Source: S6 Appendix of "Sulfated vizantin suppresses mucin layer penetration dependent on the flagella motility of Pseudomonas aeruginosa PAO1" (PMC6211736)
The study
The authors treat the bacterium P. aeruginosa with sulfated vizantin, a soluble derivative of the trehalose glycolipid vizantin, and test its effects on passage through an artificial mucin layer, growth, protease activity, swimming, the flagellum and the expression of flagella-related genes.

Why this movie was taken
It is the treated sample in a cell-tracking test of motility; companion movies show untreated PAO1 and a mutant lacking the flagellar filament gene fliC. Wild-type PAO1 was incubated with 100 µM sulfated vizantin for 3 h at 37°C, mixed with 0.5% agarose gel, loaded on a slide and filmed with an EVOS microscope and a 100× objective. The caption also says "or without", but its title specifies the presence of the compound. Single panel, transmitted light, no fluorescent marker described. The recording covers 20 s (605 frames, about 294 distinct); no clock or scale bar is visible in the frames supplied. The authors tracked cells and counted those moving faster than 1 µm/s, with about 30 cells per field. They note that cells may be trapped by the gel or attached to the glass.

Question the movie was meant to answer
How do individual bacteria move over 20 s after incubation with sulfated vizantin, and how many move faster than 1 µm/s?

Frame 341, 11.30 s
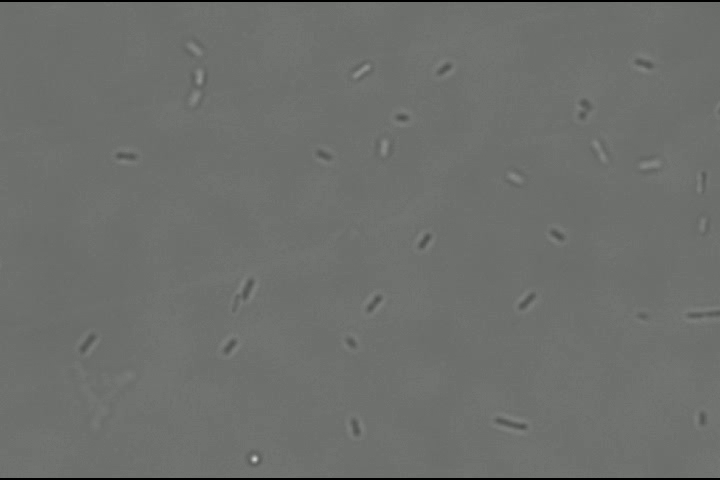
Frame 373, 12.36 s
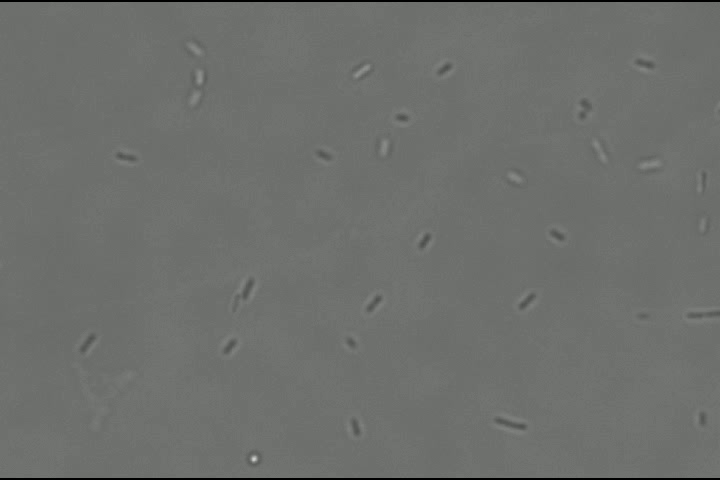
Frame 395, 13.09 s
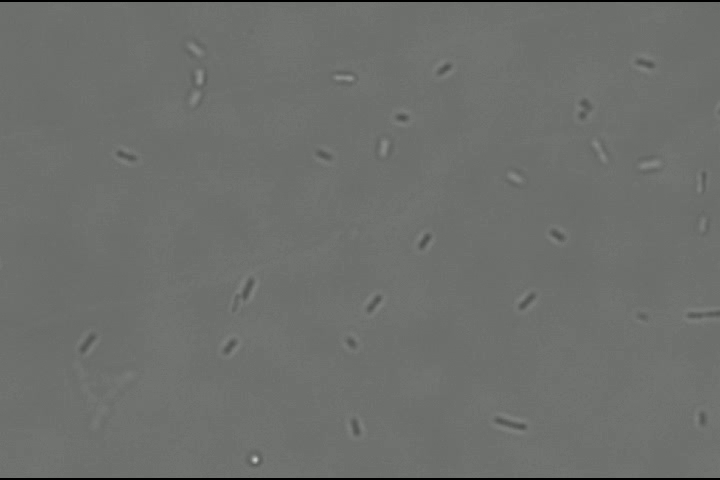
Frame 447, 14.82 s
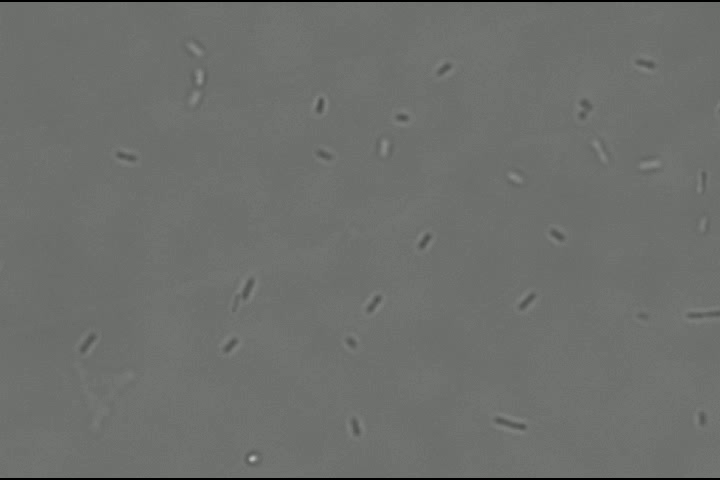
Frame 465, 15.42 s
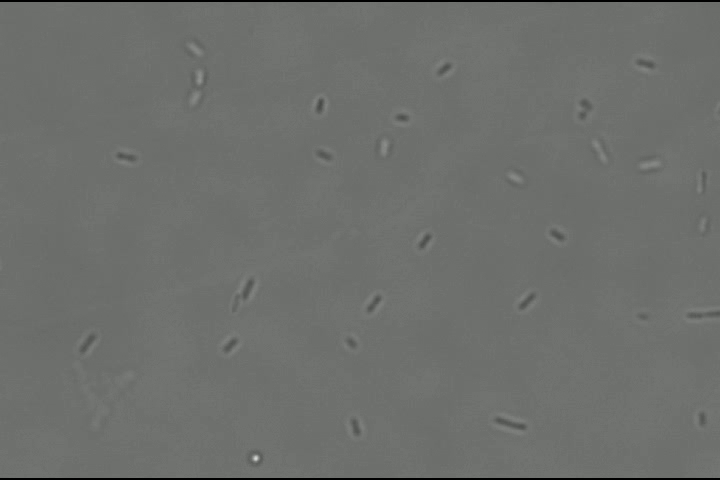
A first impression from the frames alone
One treated cell hops about three body lengths after 13 s of confinement, starting fast and turning through a large angle. Seen: the rod leaves its place between 12.96 and 13.09 s, moves lengthwise, curves through roughly a right angle, tips toward end-on, reverses contrast and stops by about 13.8 s. It advances about a quarter of a body length between 13.09 and 13.12 s, then only about 1.2 projected body lengths by 13.69 s. Known: at this scale drag stops a passive cell almost at once, so travel for nearly a second favours propulsion. Inference: at least one cell probably kept a flagellum able to drive it at several body lengths per second. That would fit a mixed population, mostly non-swimming with rare competent cells, better than uniform slowing. The apparent slowing may be partly movement in depth.

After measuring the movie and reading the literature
One drug-treated bacterium lunges, then hops
In a field of about 27 nearly still drug-treated bacteria, one cell made two failed lunges and then moved nearly three body lengths to a new resting place, within the range of speeds of untreated cells in the same gel, as a cell with a working flagellum would.

Pseudomonas aeruginosa swims with one polar flagellum, and in gels it alternates runs with entrapment. Does one treated cell's sudden move show that propulsion survives sulfated vizantin?

What cannot be settled comes first: the flagellum was not seen, depth was not measured, no passive beads or pilus mutant were filmed, and there is one hop among 29 treated tracks in one treated movie.

The move itself is real. Between frames 391 and 417 the rod travels 60 px, 2.8 body lengths, in about 0.86 s, turns and settles. Neighbours shift at most 0.6 px and a round particle 0.8 px. The image shortens and flips contrast from the leading tip, so the cell crosses focus. Its projected slowing may therefore be partly foreshortening; correcting for tilt removes a steady decline, but assumes travel along the body axis.

The first reader missed a prelude. At about 6.5 and 9.5 s the rod advances 4 and 7 px toward the later exit and springs back; template matching confirms whole-body shifts. A second treated cell jerks once by 3 px.

The controls fit a flagellar reading. Untreated cells give 29-43 moving segments, the flagellin mutant 0 of 61 tracks. That null is meaningful: the hop pasted into the mutant movie is detected down to half contrast. Two results limit the claim. The hopper's 90-106 px/s falls within the untreated 10th-90th percentile range under every linking rule tried, but the untreated median varies from 78 to 180 px/s, so modest slowing is not excluded. And automatic lunge counts flag 4 of 34 mutant tracks; three of those five events proved false and two near the edge were uncheckable.

Flagellar escape from a pore remains the best explanation of this one cell, about 85%, inferred. The wider idea, rare competent cells among mostly incompetent ones, is untested: still cells may be stuck with working motors, and the paper finds flagella on as many treated as untreated cells.

The paper already counts residual movers, about one sixth of untreated, and names trapping and attachment. I found no lunge, hop or speed distribution there. Averaged over 20 s this cell may fall below its 1 um/s cut, using an approximate scale.

The nearest paper opened shows P. aeruginosa running, trapped and escaping in agar and agarose. What is left as new is a single example under this compound. Escape rate and hop speed, measured over minutes in many treated and untreated cells, would decide what the drug changes.

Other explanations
1. Elastic release of a passive cell from strained gel or a tether (about 8%). For: sudden start and spring-back. Against: drag stops a passive cell at once (established knowledge), yet it moves for 0.86 s along a turning path; no neighbour moves. Not tested with beads.
2. Type IV pilus pulling (about 4%). For: jerky motion. Against: twitching is much slower (established knowledge); 0 of 61 fliC tracks jump, though whether that strain's pili worked was not checked.
3. Local flow or gel shift (about 2%). Against: neighbours at most 0.6 px, particle 0.8 px, but the nearest were a body length or more away.
4. Focus jump, splice or mis-link (about 1%). Against: intermediate frames are continuous and neighbours keep contrast.
For the population claim: equal competence but stronger trapping or adhesion in treated cells (about 50%, not excluded; the authors name gel trapping and glass attachment).

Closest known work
Nearest: PMC13188907 (opened) - P. aeruginosa in soft agar, also agarose: runs and reversals interrupted by entrapment, one example trapped about 30 s before escaping. Same species and behaviour; differs in softer gel, no compound, 3D tracking and labelled flagella. Left as new: one example in a cell treated with sulfated vizantin, with two lunges before escape.
PMC6502825 (opened): E. coli hopping and trapping in porous media; trapped cells reorient widely, this rod kept its direction within a few degrees.
PMC12205082 (opened): P. putida in 0.25-0.3% agar, mean dwell 2.07 and 3.63 s.
PMC6211736 (opened): source; counts residual movers only.
PMC7687742 (search abstract only): sulfated vizantin and streptococcal biofilm, no swimming. Searches 19, 27, 28 gave no single-cell hop kinetics under the compound.

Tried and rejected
Drift, splice, focus jump: none. Hop pasted into the fliC movie: found at 0.5, 0.73 and 1.0 times contrast, missed at 0.3; a first version returned no output. Speed match to untreated cells: holds only as a broad range, because the untreated median halves with stricter linking; the earlier single figure of 180 px/s is withdrawn as a benchmark. Lunge counts as a live/dead test: fails without checking by eye or template; one treated flag at (199,77) was also false. Jitter as a live/dead test: uninformative, median 0.097 px treated, 0.104 px fliC. Some treated objects drift slowly (long rod 5.3 px, others 2-3 px, over 20 s), so the field is not perfectly rigid. Trap durations were not measured since untreated tracks break.

